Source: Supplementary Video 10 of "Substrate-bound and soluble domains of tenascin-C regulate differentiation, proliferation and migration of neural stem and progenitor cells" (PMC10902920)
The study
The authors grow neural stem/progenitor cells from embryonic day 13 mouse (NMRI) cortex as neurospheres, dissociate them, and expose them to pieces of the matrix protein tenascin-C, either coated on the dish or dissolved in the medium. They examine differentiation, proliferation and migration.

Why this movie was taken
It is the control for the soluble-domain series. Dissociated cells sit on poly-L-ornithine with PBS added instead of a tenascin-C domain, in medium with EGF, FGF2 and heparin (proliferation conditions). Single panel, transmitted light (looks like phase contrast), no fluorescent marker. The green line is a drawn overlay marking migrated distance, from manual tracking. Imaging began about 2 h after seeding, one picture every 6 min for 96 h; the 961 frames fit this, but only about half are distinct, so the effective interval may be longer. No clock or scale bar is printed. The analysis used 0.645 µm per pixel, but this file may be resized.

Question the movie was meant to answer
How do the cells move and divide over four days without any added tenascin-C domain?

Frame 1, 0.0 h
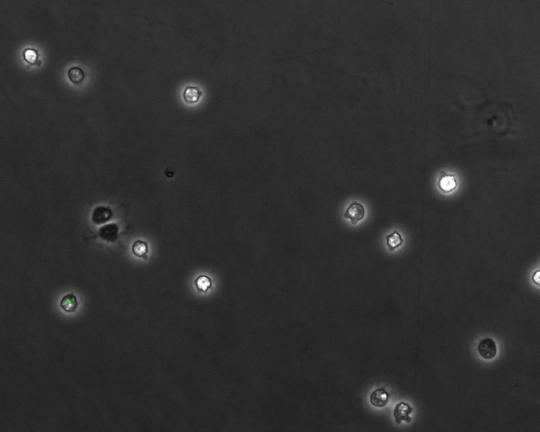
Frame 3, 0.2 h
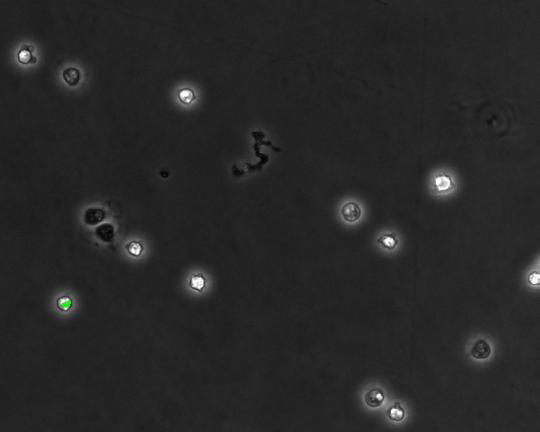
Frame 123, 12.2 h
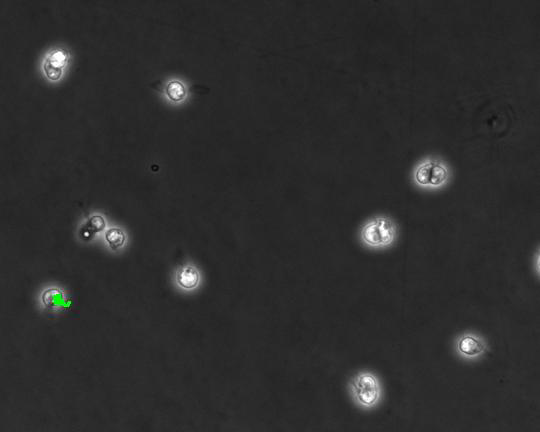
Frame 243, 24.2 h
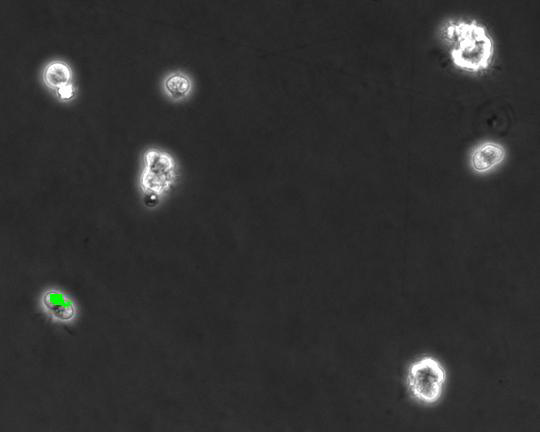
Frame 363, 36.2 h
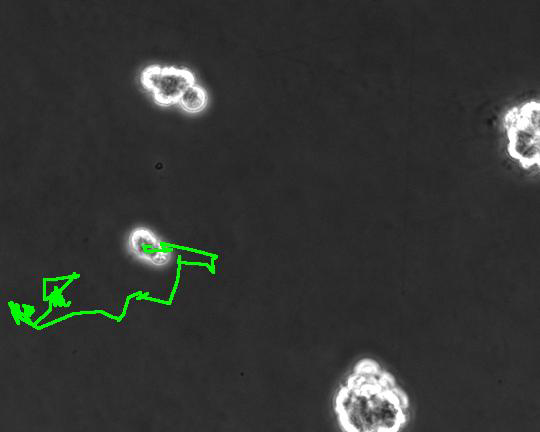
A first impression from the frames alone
Two-cell doublets appear to rotate in place before they travel. The line joining the two cells changes direction while the pair keeps its position. The isolated sister pair is oblique at 8.2 h, side by side at 10.9 and 12.2 h, and turned about 90 degrees by 13.7 h. The corner pair also switches between side by side and end to end (8.2, 12.2, 13.7, 16.4 h). A phase-dark ruffle lies beside the sister pair at 13.7 h. In other cohesive epithelial doublets, each cell crawling on its partner gives sustained spinning. If that happens here, the rolling suggested for later neurospheres could begin at the two-cell stage, as motility spent on rotation rather than travel. The rotation is inferred from sparse frames; back-and-forth rocking would look similar. The notes do not discuss it for these pairs.

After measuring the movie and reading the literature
Neural progenitor pairs loosen, then tumble without direction
Some attached pairs of mouse neural progenitor cells hold one orientation for hours and then begin to turn on the spot, but none of the pairs measured was shown to spin steadily in one direction.

What could not be tested comes first: these phase-contrast movies show neither contact with the dish nor which cell is which, and at one distinct picture per nominal 12 minutes a very fast spin could look random. Cause and detachment are therefore inferred.

Pairs of joined neural progenitors do turn on the spot. The isolated sister pair divides at frames 77-79 and stays joined, while its long axis swings through a median of 32 degrees per step and its centre moves only a few pixels. The method recovers synthetic rotations to about 1 degree, and a dead pair is steady to under 1 degree per step.

Steady spinning was shown in none of eight pairs in five movies. The sister pair made 19 steps one way and 22 the other, with no persistence. Simulated one-way spins of 15 to 75 degrees per step would rarely look so balanced, but one near 90 degrees would about half the time. Some results lean the other way: a 280-degree excursion (p=0.12), a 4 to 11 split among the 15 steps measured on clearly elongated images, and two uncorrected correlation statistics.

The more useful finding is that some pairs change state. Displacement steps rise several-fold in four of eight pairs; turning, measured only on elongated images, rises strongly in three of these, weakly in the fourth and mildly in a pair of Video 1. Before that, the corner and bottom pairs of this movie hold their axes within a few degrees per step. Another pair in Video 5 never switches, the sister pair was already tumbling soon after division, and one pair was too brief. Turning and displacement do not always change at the same frame, so a single sharp release is not established.

Loosening from the dish, then irregular motion about a tether, fits best. A hand estimate suggests thermal motion alone could turn a loose pair by tens of degrees in 12 minutes, so tumbling does not prove that cells crawl on each other. In Video 6 the pair repeatedly shrinks to one bright outline and reappears as two cells, which looks like standing upright and hints at active force. Shared shaking as sole cause is unlikely: turns of the two tumbling pairs are uncorrelated (-0.01, n=47), though another comparison gave +0.39 on 16 steps.

The paper plots distance and divisions, not orientation. The nearest paper opened reports oscillation and brief rotation of trapped neural stem cells over seconds. This is a modest new case; faster imaging with labelled nuclei and a contact readout would decide.

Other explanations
(1) Active sustained spinning, each cell crawling on its partner (first reader): about 12%. For: the 280 deg excursion in A, the 4 v 11 sign split in A's elongated images, two uncorrected correlation statistics, and aliasing that leaves a spin near 90 deg per step open. Against: balanced signs in A (19/22), B (14/17) and Video 5 bottom (15/17), no clear positive step persistence, slower spins excluded by simulation, and joined pairs with protrusions that stay locked for hours.
(2) Active but undirected rocking without loss of grip: about 18%. For: protrusions, upright images, switch times that differ by measure. Against: protrusions look as common around locked pairs, though they were not counted.
(3) Stage shaking or medium currents as sole cause: about 4%. For: several spots imaged per condition, so the stage moves. Against: A-B step correlations -0.01 (rotation) and -0.21 (x and y), n=47, while C is locked in the same field. The A-C rotation correlation is +0.39 but on only 16 steps, so weak shared motion is not excluded.
(4) Camera, drift or measurement artefact: under 1% for the large turns; but low elongation inflates angle noise, so raw medians in rounded pairs are upper values.
(5) One cell detaching and re-attaching: under 2%; adjacent frames of A show the cells joined.

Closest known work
Opened: PMC3367915 (keyword passages), an optical-trap study of neural stem cells joining. It reports oscillatory motion after filopodial adhesion and one trapped cell rotating counterclockwise on brief filopodial attachment to a neurosphere. Same: neural progenitors, adhesion, small swinging or turning. Differs: trapped cells, seconds rather than hours. What is left as new is only the hours-long locked state followed by undirected tumbling in free pairs.
Not opened, abstracts only: PMC9943890 (collective rotation of T84 epithelial colonies); PMC4686989 (model of coherent rotation of confined cells); PMC3016423 (neurosphere growth model).
Rotating epithelial doublets (MDCK, breast) are known to me from recall; searches did not retrieve those papers, so this is a lead, not a test.

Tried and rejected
Persistent turning by sign balance, run length, step correlation, excursion range and axis correlation against shuffled signs: no consistent support. Shared jolts: none clear for A-B; A-C too few steps. One sharp switch per pair: not supported in every pair, since turning and displacement change at different frames. Restricting to elongated images left A (15 steps) and Video 8 (17) too short for a change-point test. The dead-pair track before about frame 107 was unreliable and was not used. Earlier raw medians for Video 6 after rounding (up to 66 deg) are inflated by low elongation and are replaced by 5 to 19 deg. Force, adhesion and cell identity could not be tested.

